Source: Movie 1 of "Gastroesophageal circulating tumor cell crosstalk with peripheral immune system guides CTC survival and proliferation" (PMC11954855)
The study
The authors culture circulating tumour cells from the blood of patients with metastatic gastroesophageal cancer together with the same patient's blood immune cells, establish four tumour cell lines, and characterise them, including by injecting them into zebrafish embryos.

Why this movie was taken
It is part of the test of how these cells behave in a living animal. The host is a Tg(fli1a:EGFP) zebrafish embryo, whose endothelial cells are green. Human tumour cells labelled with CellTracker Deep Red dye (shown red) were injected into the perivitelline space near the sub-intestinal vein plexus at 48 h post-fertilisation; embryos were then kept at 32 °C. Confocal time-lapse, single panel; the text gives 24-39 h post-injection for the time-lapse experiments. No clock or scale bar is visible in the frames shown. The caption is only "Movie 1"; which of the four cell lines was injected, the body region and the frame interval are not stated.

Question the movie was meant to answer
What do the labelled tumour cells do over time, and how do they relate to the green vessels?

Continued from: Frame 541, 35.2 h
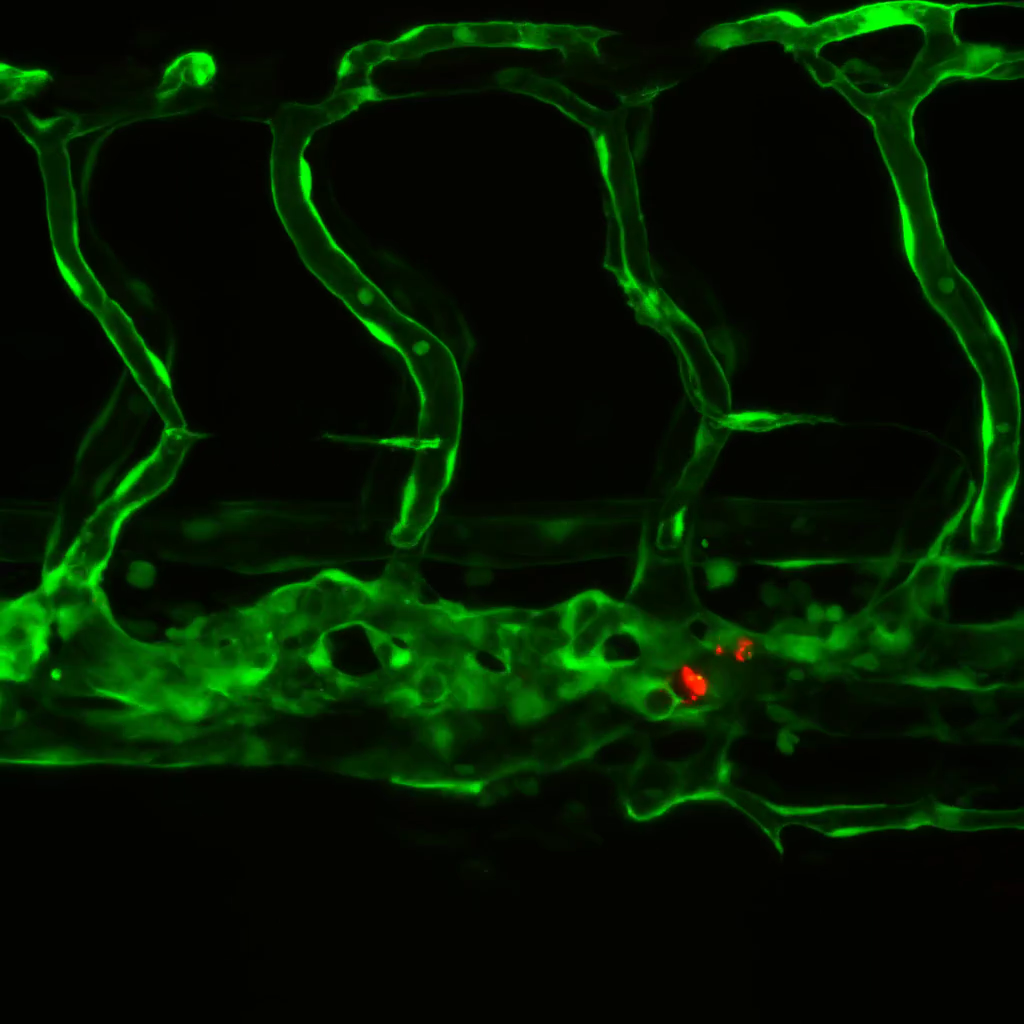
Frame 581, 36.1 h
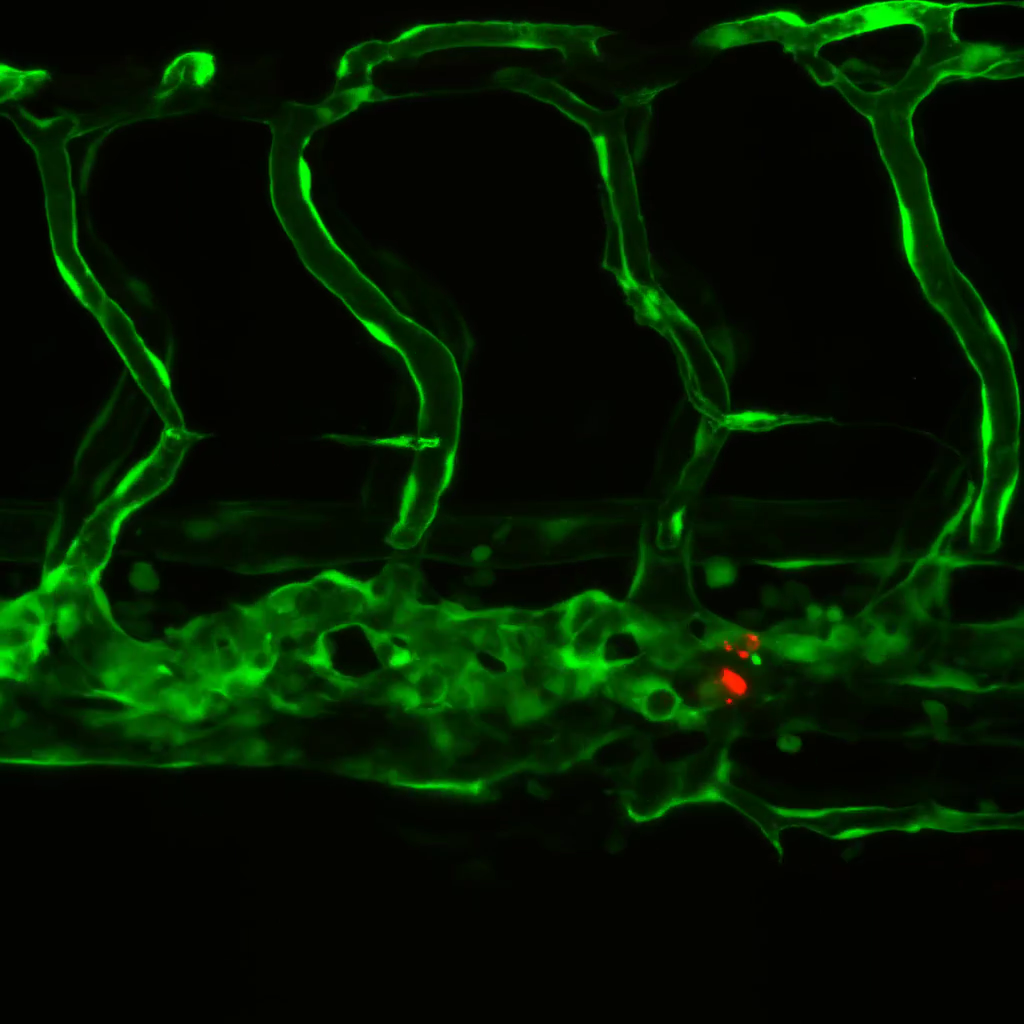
The main dye-labelled group resumes crawling and slips beneath the farther clump, probably as one carrier whose dye fills only part of it. It moves about one intersegmental vessel width, mostly in the second half of the interval. The dark pocket first widens behind the dye, with faint dye haze inside. Once the dye has moved on, a dim EGFP patch reappears on the pocket's far side, where a similar patch lay before the group came. The part next to the hole's rim stays dark, as it was before. So the group most likely occupied an existing tissue gap and covered or displaced its neighbour, and the pocket does not show how large the carrier is. Macrophage and tumour cell remain equally open on this evidence.

The farther clump draws in its stray grain, then opens into a loose cluster almost in place. The groups are now closer than one vessel width, without visible contact. A bright EGFP-positive speck appears beside the clump, possibly host debris. The main body's small EGFP overlaps vanish, weakly favouring depth stacking.

The two round EGFP-positive cells leave their intersegmental vessel. The side channel on the vessel dorsal to the clump widens a little more, while the endothelium beside the dye shows no sprout.

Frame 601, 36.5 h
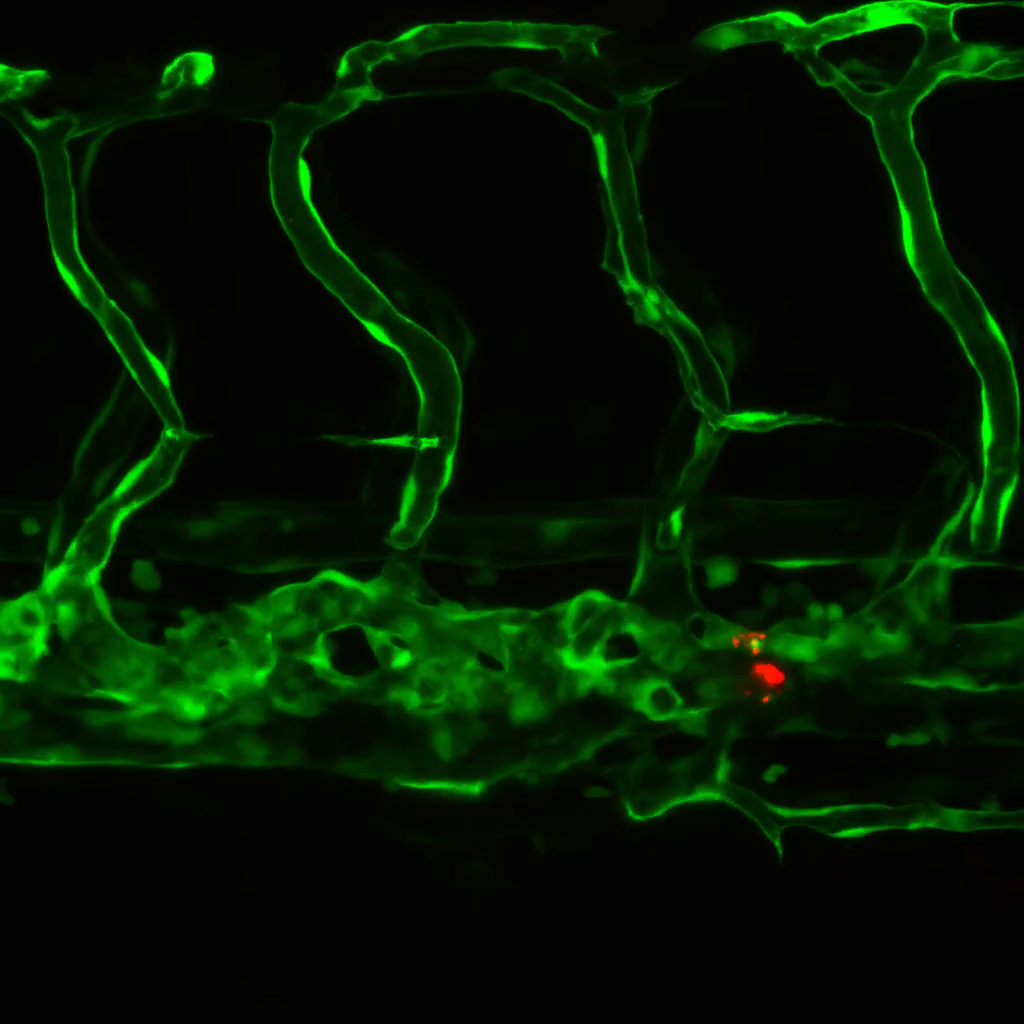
The main dye-labelled group keeps crawling past the underside of the farther clump instead of joining it. It covers about one intersegmental vessel width in the direction of its recent travel, while its small ventral piece keeps pace and faint dye haze trails behind. The shared movement again suits one carrier, and the passage without visible contact argues against the clump having been its target.

The clump barely shifts, but its grains now surround the EGFP-positive speck that lay beside it. A stationary macrophage could have taken up host debris alongside tumour dye, although stacking in depth remains possible and would look the same. In this niche, macrophages do take up fluorescent material from blood stem cells [PMC9524573].

Behind the main group, the dark gap beside the hole and the dim EGFP patch next to it both persist. The group has therefore left the local tissue much as it found it, with no lasting opening that can be blamed on its passage.

Below the vein, a rounded EGFP-positive cell becomes angular and shifts ventrally, whereas the large one under the aorta stays. The endothelium shows no sprout or breach beside the dye.

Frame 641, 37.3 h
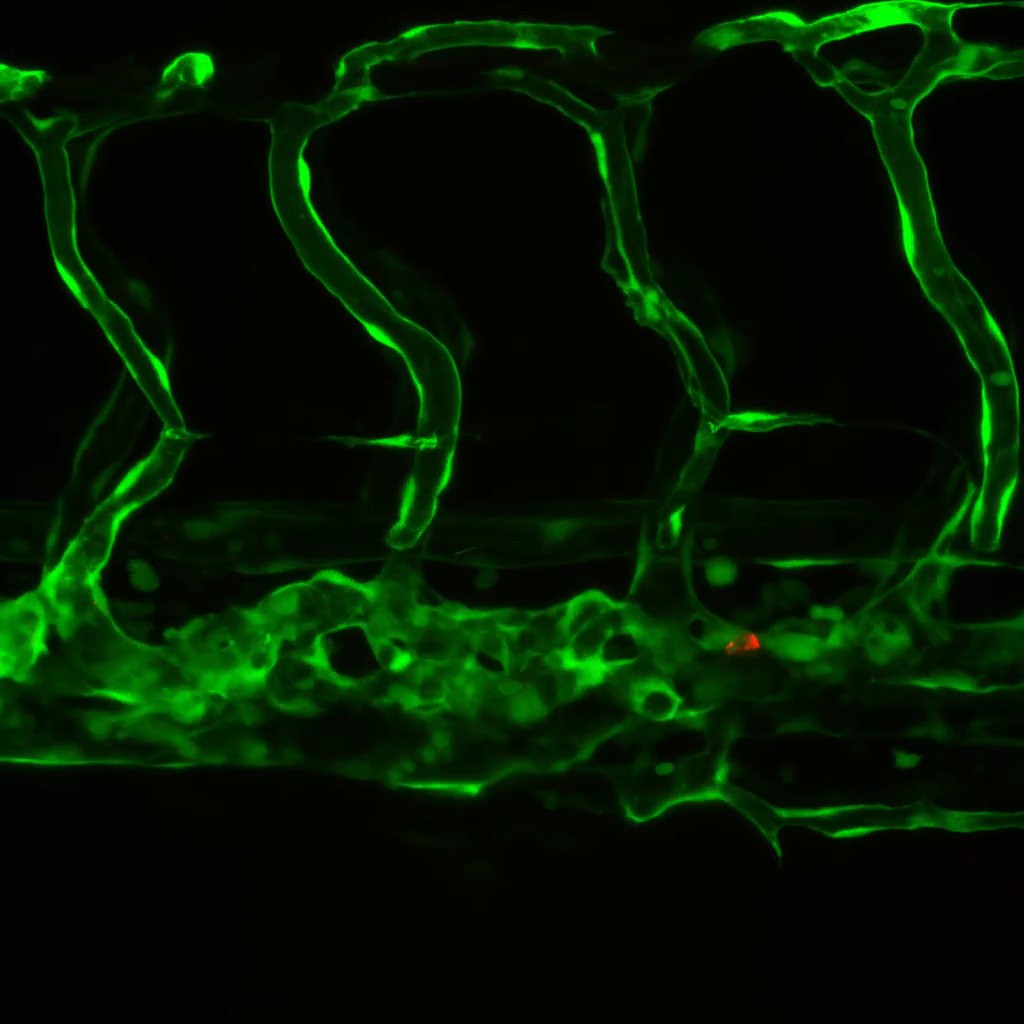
The main dye-labelled group leaves the imaged tissue, while the farther clump stays held in the plexus. The group and its small companion are gone within one sampling step, leaving no dye debris and no enlarged clump, which argues against fusion with the clump or break-up on the spot. A carrier that lost its hold inside the vein could be swept headward in seconds. Movement out of the imaged depth is equally possible, because a crawl to the edge of the view would have had to outpace its fastest earlier move. Its disappearance proves neither re-entry into blood nor exit from a vessel.

The farther clump's grains draw into a compact, two-part body almost in place. The EGFP-positive speck among them is no longer visible, so it may have been passing or stacked in depth, which weakens the idea that a macrophage had eaten host debris.

Round EGFP-positive cells now lie within the intersegmental vessel nearest the presumed head side, consistent with continuing circulation. The endothelium shows no gap or sprout where the group was.

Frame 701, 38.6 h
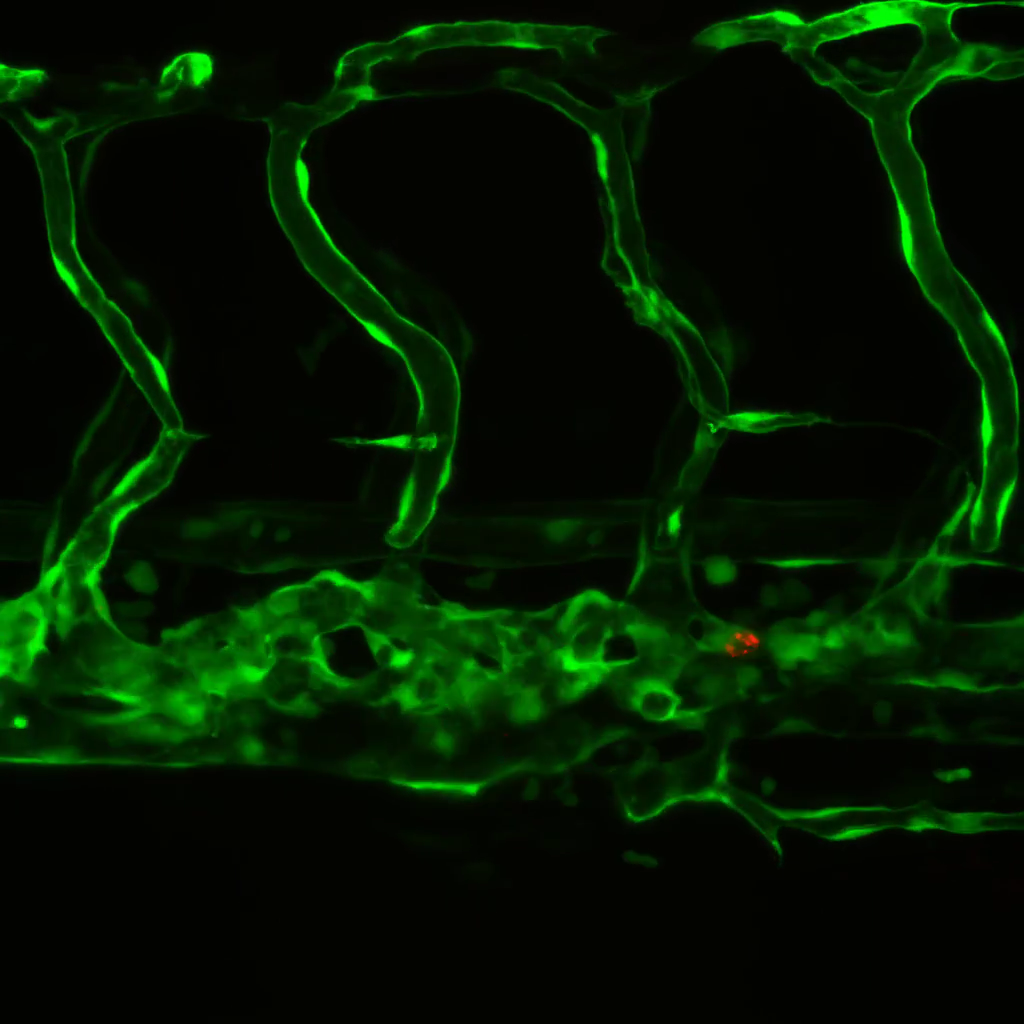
The farther clump stays held in the plexus and loosens again: its compact two-part body opens into several lobes, then into at least half a dozen grains within a rounded outline about one intersegmental vessel wide, its centre barely moving. Since this tightening and loosening has repeatedly reversed at one site, the grains more likely shift within one sessile cell than scatter from a disintegrating one. Dye-filled vesicles in a resident macrophage fit best, though a tumour cell with dye concentrated in vesicles would look similar.

The main group does not return, leaving its fate open.

A small, bright EGFP-positive body appears just above the vein's ventral wall and stays, probably an attached blood cell or host fragment, while round cells elsewhere pass through an intersegmental vessel and the aorta. A faint, branched EGFP-positive cell between two intersegmental vessels seems to move dorsally, probably a wandering leukocyte. The endothelium neither sprouts nor opens beside the clump.

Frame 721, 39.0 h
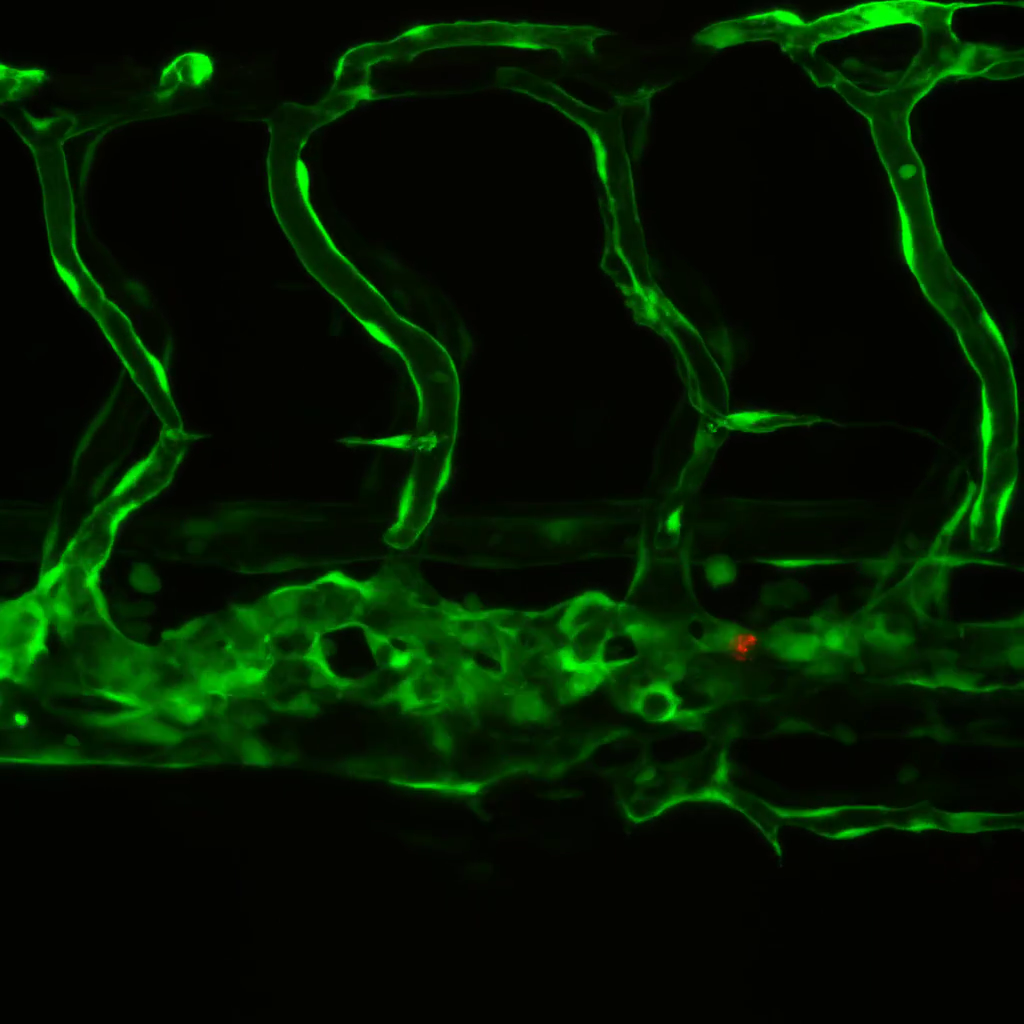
The farther clump tightens once more without leaving its site in the plexus, as one anchored cell shifting its contents would. Its separate grains gather into a narrower, irregular mass about two-thirds of an intersegmental vessel wide, with faint dye between them. Another reversal argues against progressive break-up. A resident macrophage holding dye-filled vesicles remains my preferred guess, but without a macrophage marker a surviving tumour cell cannot be excluded.

A round EGFP-positive cell now lies within the intersegmental vessel nearest the presumed head side, while the elongated bodies in and below the vein region have gone, consistent with mobile blood cells and leukocytes. The large cell under the aorta and the small body at the ventral wall stay attached.

The main group is still absent. So the movie shows prolonged retention at one site and slow migration elsewhere, but neither clear exit from a vessel nor tumour growth. The endothelium beside the clump remains unchanged.

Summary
Blood circulates through the zebrafish aorta, intersegmental vessels and caudal vein plexus while a little dye-labelled human material remains among the venous channels. It probably arrived in blood, but its arrival was not filmed. The embryo is sampled about every 25 min. From 24 to about 30.7 h, the main dye group changes shape and moves back and forth near one site. A nearby speck disappears around 29 h. From 30.7 to 34.4 h, the main group travels ventrally and then along the vein, crossing about sixteen intersegmental vessel widths. It settles in a gap beside a plexus hole by 35.2 h, passes beneath the second clump by 36.5 h and is gone at 36.9 h, fate unknown. The second clump stays in the plexus to 39 h, alternately tightening and loosening, with a net shift of only about half a vessel width. Coordinated movement of dye pieces suggests one carrier, either a macrophage containing tumour material or a motile tumour cell. Dye points far smaller than a cell appear briefly within vessel outlines, consistent with circulating debris. Round EGFP-positive cells appear and vanish in vessels, consistent with continuing circulation. The endothelium neither sprouts nor visibly opens toward the dye, but far from it one intersegmental vessel widens a side channel from about 34 h.

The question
The movie answers partly. Dye-labelled material persists for 15 h beside or within the plexus: one clump is retained (24.0–39.0 h), and one group migrates slowly (30.7–36.5 h) before vanishing. Comparing 30.7, 33.2, 36.5 and 37.3 h shows this best. Both overlap or adjoin EGFP-positive vessels, but without depth information I cannot place them inside, in the wall or outside. No extravasation, clear division, tumour growth or vessel recruitment toward the dye is visible. The small, granular bodies may not be intact tumour cells. In another xenograft, a tracer dye (DiI) overestimated tumour growth, probably because it passed to host tissue and stayed in dead cells [PMC10353338]. So even the migration cannot be assigned to tumour cells with confidence.

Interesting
1. Separate dye pieces travel as one unit. They keep together over about sixteen vessel widths while merging and splitting. This could mean dye packets in a macrophage or dye-filled vesicles in a tumour cell. The dark pocket at 35.2 h does not decide it, because part of that gap was there before the group and stayed after it. I am moderately sure of one carrier, unsure of identity. Test with an mpeg1 macrophage reporter, a human nuclear label and a death marker, in three dimensions.

2. Neighbouring dye groups differ in mobility. One clump pulses in place for 15 h while another migrates past it. This could reflect carrier type or adhesion to different niches. The difference is clear; its cause is a guess. Test by tracking many embryos with luminal dye and macrophage depletion.

3. Vessels change away from the dye. From about 34 to 39 h, a side channel on one intersegmental vessel roughly doubles in width, while the presumed lymphatic spurs do not advance and one thins and shortens by about half a vessel width. The channel could be a second lumen dilating with flow, although a slow tilt of the embryo may contribute. Lymphatic precursors normally leave this midline position after about ten hours [PMC9042226], so the spurs may be delayed or may be something else. I am fairly sure of both changes, less of their cause. Test with luminal dye, a lyve1b reporter and uninjected, less-illuminated siblings at 28 and 32 °C.

